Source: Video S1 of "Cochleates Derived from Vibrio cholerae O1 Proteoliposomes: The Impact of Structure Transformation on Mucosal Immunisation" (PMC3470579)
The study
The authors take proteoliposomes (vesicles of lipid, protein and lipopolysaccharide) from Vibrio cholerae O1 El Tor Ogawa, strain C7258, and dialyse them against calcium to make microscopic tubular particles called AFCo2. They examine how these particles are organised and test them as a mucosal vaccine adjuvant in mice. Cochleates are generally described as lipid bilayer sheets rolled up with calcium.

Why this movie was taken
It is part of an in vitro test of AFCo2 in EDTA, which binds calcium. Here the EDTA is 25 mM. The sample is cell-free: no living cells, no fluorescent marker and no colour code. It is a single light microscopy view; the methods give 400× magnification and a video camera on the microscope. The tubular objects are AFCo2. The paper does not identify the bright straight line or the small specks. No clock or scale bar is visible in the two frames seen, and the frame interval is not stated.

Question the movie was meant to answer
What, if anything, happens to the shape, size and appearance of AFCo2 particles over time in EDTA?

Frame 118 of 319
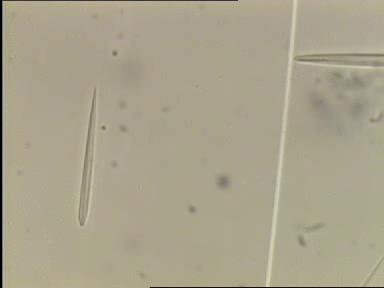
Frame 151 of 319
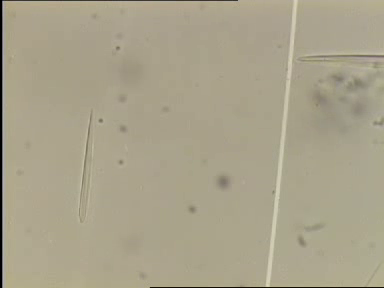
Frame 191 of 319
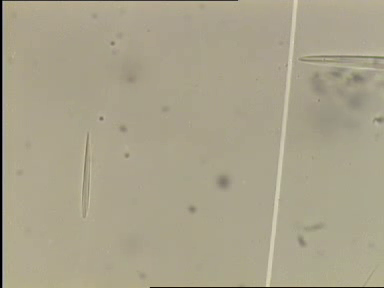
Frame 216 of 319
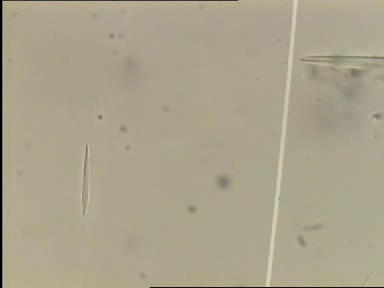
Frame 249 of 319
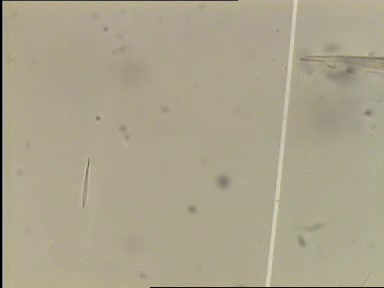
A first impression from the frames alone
Erosion of the second tubule stops while its neighbours keep dissolving. Seen: after coming into focus, the second tubule's tip retreats slightly until about frames 191-216, then stays put to the end, while its shaft farther back keeps its width. Over the same frames the first tubule goes from about 60% of its length to nothing and the third becomes a short thin line. The arrest roughly coincides with debris closing against the tip, yet the tip does not resume retreat when the debris has moved off by frames 309-319. That weakens simple shielding or local EDTA depletion by the debris. Inference: this tubule may have a more resistant composition or packing, for example more protein or lipopolysaccharide, or a less soluble core exposed after its outer layers left.

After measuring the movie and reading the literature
One cochleate stops shrinking while its neighbour vanishes
In a calcium-removing solution one lipid tubule dissolves completely, while the only visible end of a second tubule about 20 micrometres away wears back slightly and then stays put for the last third of the movie, for a reason the movie cannot settle.

What could not be tested comes first: there is no second movie, only one end of the second tubule is visible, and nothing here measures composition, calcium or EDTA. The count is 1 of 3 tubules in 1 movie.

Cochleates are calcium-held lipid rolls, and this movie asks what EDTA does to those made from Vibrio cholerae proteoliposomes. The paper follows the left tubule until it disappears; its Fig. 6 crops out the others. The finding concerns a second tubule at upper right.

The arrest is real within the footage. The second tubule's tip recedes at about 0.09 pixel per frame in frames 110-150, about 0.03 in 150-216, and with no net retreat over 216-319. Over that last period the left tubule goes from about 71 pixels to nothing, its ends moving at 0.2-0.4 pixel per frame, so comparable erosion would have been seen. One measurement went against this: frames 300-319 alone gave +0.08 pixel per frame. On rechecking, the late slope changes sign with the threshold, while the tip position before and after the debris agrees within about 0.5 pixel. A resumption in the last frames is therefore not excluded. The stage does not drift, and an internal mark stays put while the tip recedes, though it is weak at the end. The shaft thins slightly to about frame 195 and is about as wide at the end.

Two parts of the first account need changing. The third tubule's visible tip slows too, by an uncertain amount because the drift-corrected measurement failed. And the second tubule slows gradually from about when the debris below it reverses direction, near frame 155, before debris touches it. Debris is still close at the end, so its departure is a weak test of shielding.

The cause is open. I slightly favour depleted EDTA or released calcium in the crowded right half; in the paper's counts particles survive at 10 mM EDTA and none at 25 mM. Against this, small molecules should cross the 20 micrometres between the tubules in about a second, while the arrest lasts about eight. A sturdier tubule is thus a strong rival. So is end asymmetry: the left tubule's ends differ up to tenfold in rate. 'More protein or LPS' is speculation.

The paper does not mention the survivor. Seven searches found no single cochleate arresting in chelator. The nearest opened work is the source itself. What is left as new is one arrested tubule end, a modest qualification of uniform rapid unfolding.

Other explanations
(a) T2 is intrinsically more resistant in composition, packing or core, as the first reader proposed (about 35%). For: T1 disappears while T2 keeps shaft and tip in the same field, and fast diffusion argues against a local solution difference. Against or untested: no composition or birefringence signal; T2 did recede before; T3 seems to slow as well; 1 tubule.
(b) End-to-end asymmetry: only one end of T2 is in view and it is a slow end (about 18%). For: T1's own ends differ up to about tenfold (0.87 versus 0.08 px/frame, frames 90-120), and T2's 0.09 px/frame in 110-150 matches T1's slow end. Against: T1's slow end never stops and speeds up later, and T2's shaft also nearly stops thinning.
(c) Artefact: sliding, drift, focus or debris covering the tip (about 7%). Against: fixed internal mark and no stage drift, same tip position before and after debris. For: focus step near 146-152, debris over 230-305, and the mark is weak at the end.
(d) Direct shielding by debris: slowing starts before contact; only about 14 partly clear frames follow, with debris still close, so the lack of resumption is a weak test. Counted within the best explanation.

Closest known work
Nearest: PMC3470579 (source, opened): the same movie, complete disappearance of T1, and partial clearance at low EDTA in bulk counts. Left as new: a time course of one other tubule in nominal 25 mM EDTA whose visible end stops. PMC10512065 (opened at matching passages): EDTA makes cochleates lose their structure and give large vesicles; no single-particle kinetics in those passages. PMC9885995 (opened at matching passages): single calcite particles dissolving under the microscope, rate controlled by transport of ions away from the surface; different material, no arrest in those passages. PMC3582446 (opened at matching passages): related AFCo1 cochleates, size and shape stability; no EDTA passage found. PMC8512329 (abstract only, not opened): Salmonella Infantis cochleates, tubular shape. Seven searches found no report of an individual cochleate arresting in a chelator; the search covers only titles and abstracts of open papers.

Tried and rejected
Stage drift rejected; sliding of T2 made unlikely. Direct debris contact as the first trigger rejected because slowing begins earlier. Automatic wall-gradient widths and outer-contrast widths for T2 discarded because they jumped between edges. The a check tip tracker after frame 250 discarded (debris). Late-frame tip slopes depend on threshold and are not relied on. The drift-corrected T3 tip measurement failed. Speck tracking near T1 was not used. Rejected claim: that T3 dissolves on unaffected.

